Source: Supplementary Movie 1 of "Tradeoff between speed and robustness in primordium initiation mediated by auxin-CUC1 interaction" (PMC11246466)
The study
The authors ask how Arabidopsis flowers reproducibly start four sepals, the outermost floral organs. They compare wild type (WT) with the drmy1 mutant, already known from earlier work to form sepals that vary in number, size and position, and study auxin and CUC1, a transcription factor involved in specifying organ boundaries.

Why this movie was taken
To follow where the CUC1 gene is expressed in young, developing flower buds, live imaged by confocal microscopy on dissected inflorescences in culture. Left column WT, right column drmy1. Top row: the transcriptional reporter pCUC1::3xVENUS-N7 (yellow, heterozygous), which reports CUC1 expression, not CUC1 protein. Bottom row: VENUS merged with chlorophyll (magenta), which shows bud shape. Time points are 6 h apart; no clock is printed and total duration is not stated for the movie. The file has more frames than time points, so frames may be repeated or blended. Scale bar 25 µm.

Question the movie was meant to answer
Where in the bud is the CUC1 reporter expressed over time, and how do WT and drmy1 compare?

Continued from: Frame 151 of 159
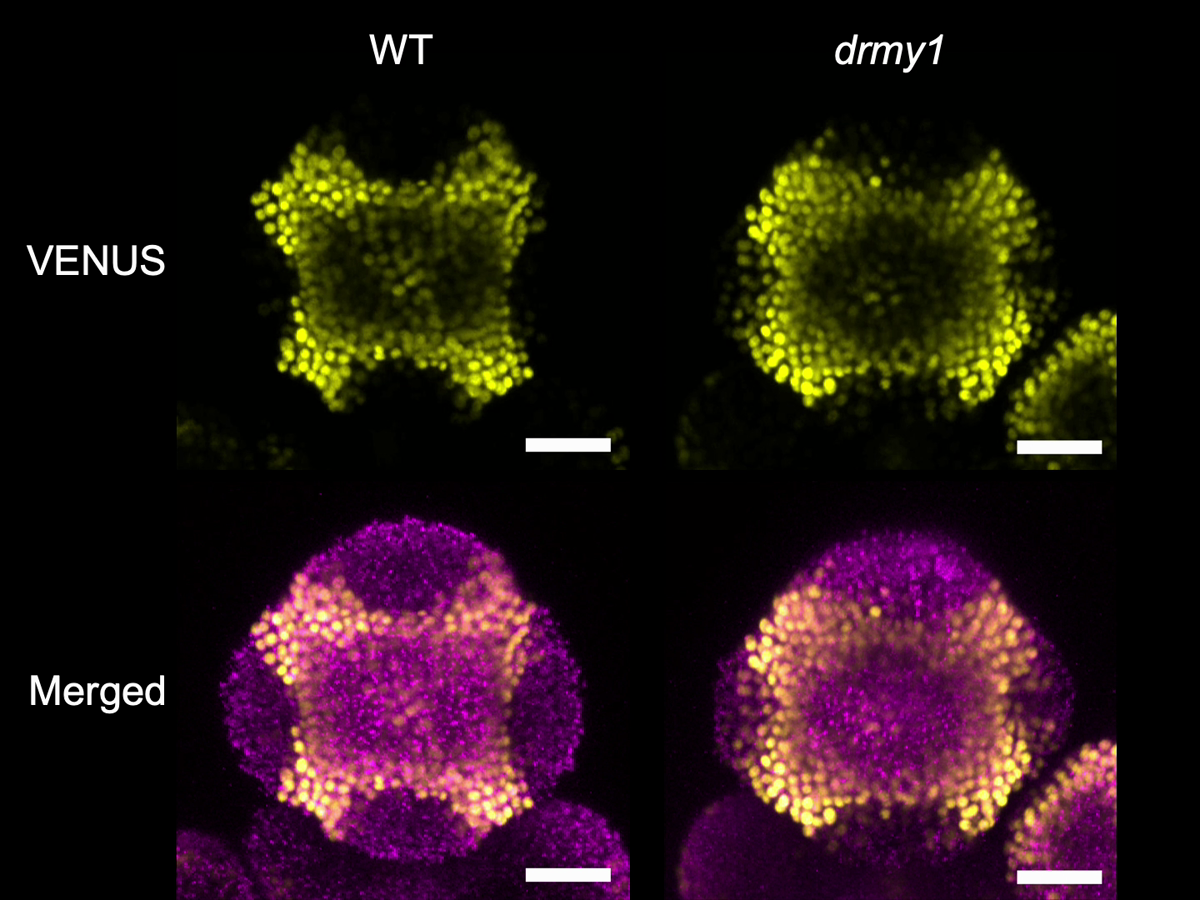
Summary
A young floral meristem must separate regions that become sepals from boundaries that restrain growth. In other work, auxin promotes the former and CUC genes mark the latter. The WT bud begins with two stripes of CUC1-expressing cells (frame 1), strengthens their ends (frame 35), then bridges them into a four-cornered ring (frames 61–80). Four reporter-poor regions outside the ring bulge as sepal primordia (frames 112–151), while VENUS-positive cells remain at the corners and in thin bands.

The drmy1 bud starts with expression across most of its dome and clears the outer region first (frames 35–80). Its ring closes only after frame 61; then its outer bridge fades while the inner band still brightens (frames 80–112). Its lateral and inner regions clear late and partially (frames 112–151), leaving broad, unequal corners. The file holds ten time points, each repeated for about 16 frames, so it spans 54 h. Over that time both buds widen alike, from about 70 to 106–110 µm, so the mutant is not simply smaller or slower-growing. DRMY1 helps confine CUC1 expression, perhaps through auxin: other work links drmy1 to reduced translation, raised cytokinin and lowered auxin signalling, an expanded CUC1 domain, and late, variable sepal initiation (PMC13508305).

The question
In WT, the CUC1 reporter resolves from two stripes into a ring with four strong diagonal corners, and stays low where sepals emerge (frames 1, 35, 80, 112 and 151). In drmy1, it begins over most of the dome, including the outer and lateral periphery, then becomes a thick ring with poor lateral and inner exclusion, and only partly resolves by frame 151.

The movie answers clearly where the promoter is active in these two buds. It answers the genotype comparison only partly: there is one main bud per genotype, and stable VENUS can outlast transcription. The buds match in width, but width is only a rough guide to stage; in the study's companion movie of CUC1 protein, a WT bud is also positive over most of its dome before it forms lateral stripes and then a ring, so the mutant's early pattern may be a prolonged early state. This movie does not show CUC1 protein, auxin or cause, nor the final sepal number.

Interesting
1. The drmy1 bud has a strong outer bridge at frame 35, when WT's is faint, yet its lateral regions clear later. Bridge formation and lateral exclusion may therefore be separately controlled. In the study's companion auxin-response movies, a WT bud has two lateral maxima well before strong inner and outer ones, whereas a drmy1 bud shows diffuse peripheral signal; early lateral auxin could be what keeps WT flanks free of CUC1. Confidence is moderate, since these are different buds. Test by imaging many stage-matched buds with both reporters together.

2. Both meristem centres contain faint VENUS-positive nuclei, but with opposite histories. The WT centre rises from almost nothing to clear signal by frame 144, which points to new transcription, perhaps preceding inner-whorl patterning. The drmy1 centre starts positive, peaks about when the ring closes and then dims, so retained VENUS could explain it. I am confident of the trends but not of their meaning, because deeper cells may contribute. Test with a destabilised reporter, CUC1 RNA in situ and depth-corrected quantification.

3. A curved row of apparently elongated nuclei lies beside one WT lateral sepal (frames 129–151). These boundary cells may be compressed as the crease forms. Confidence is low, because a tilted surface could mimic this. Test with a membrane marker, 3D segmentation and growth tracking, including in cuc1 cuc2 mutants.

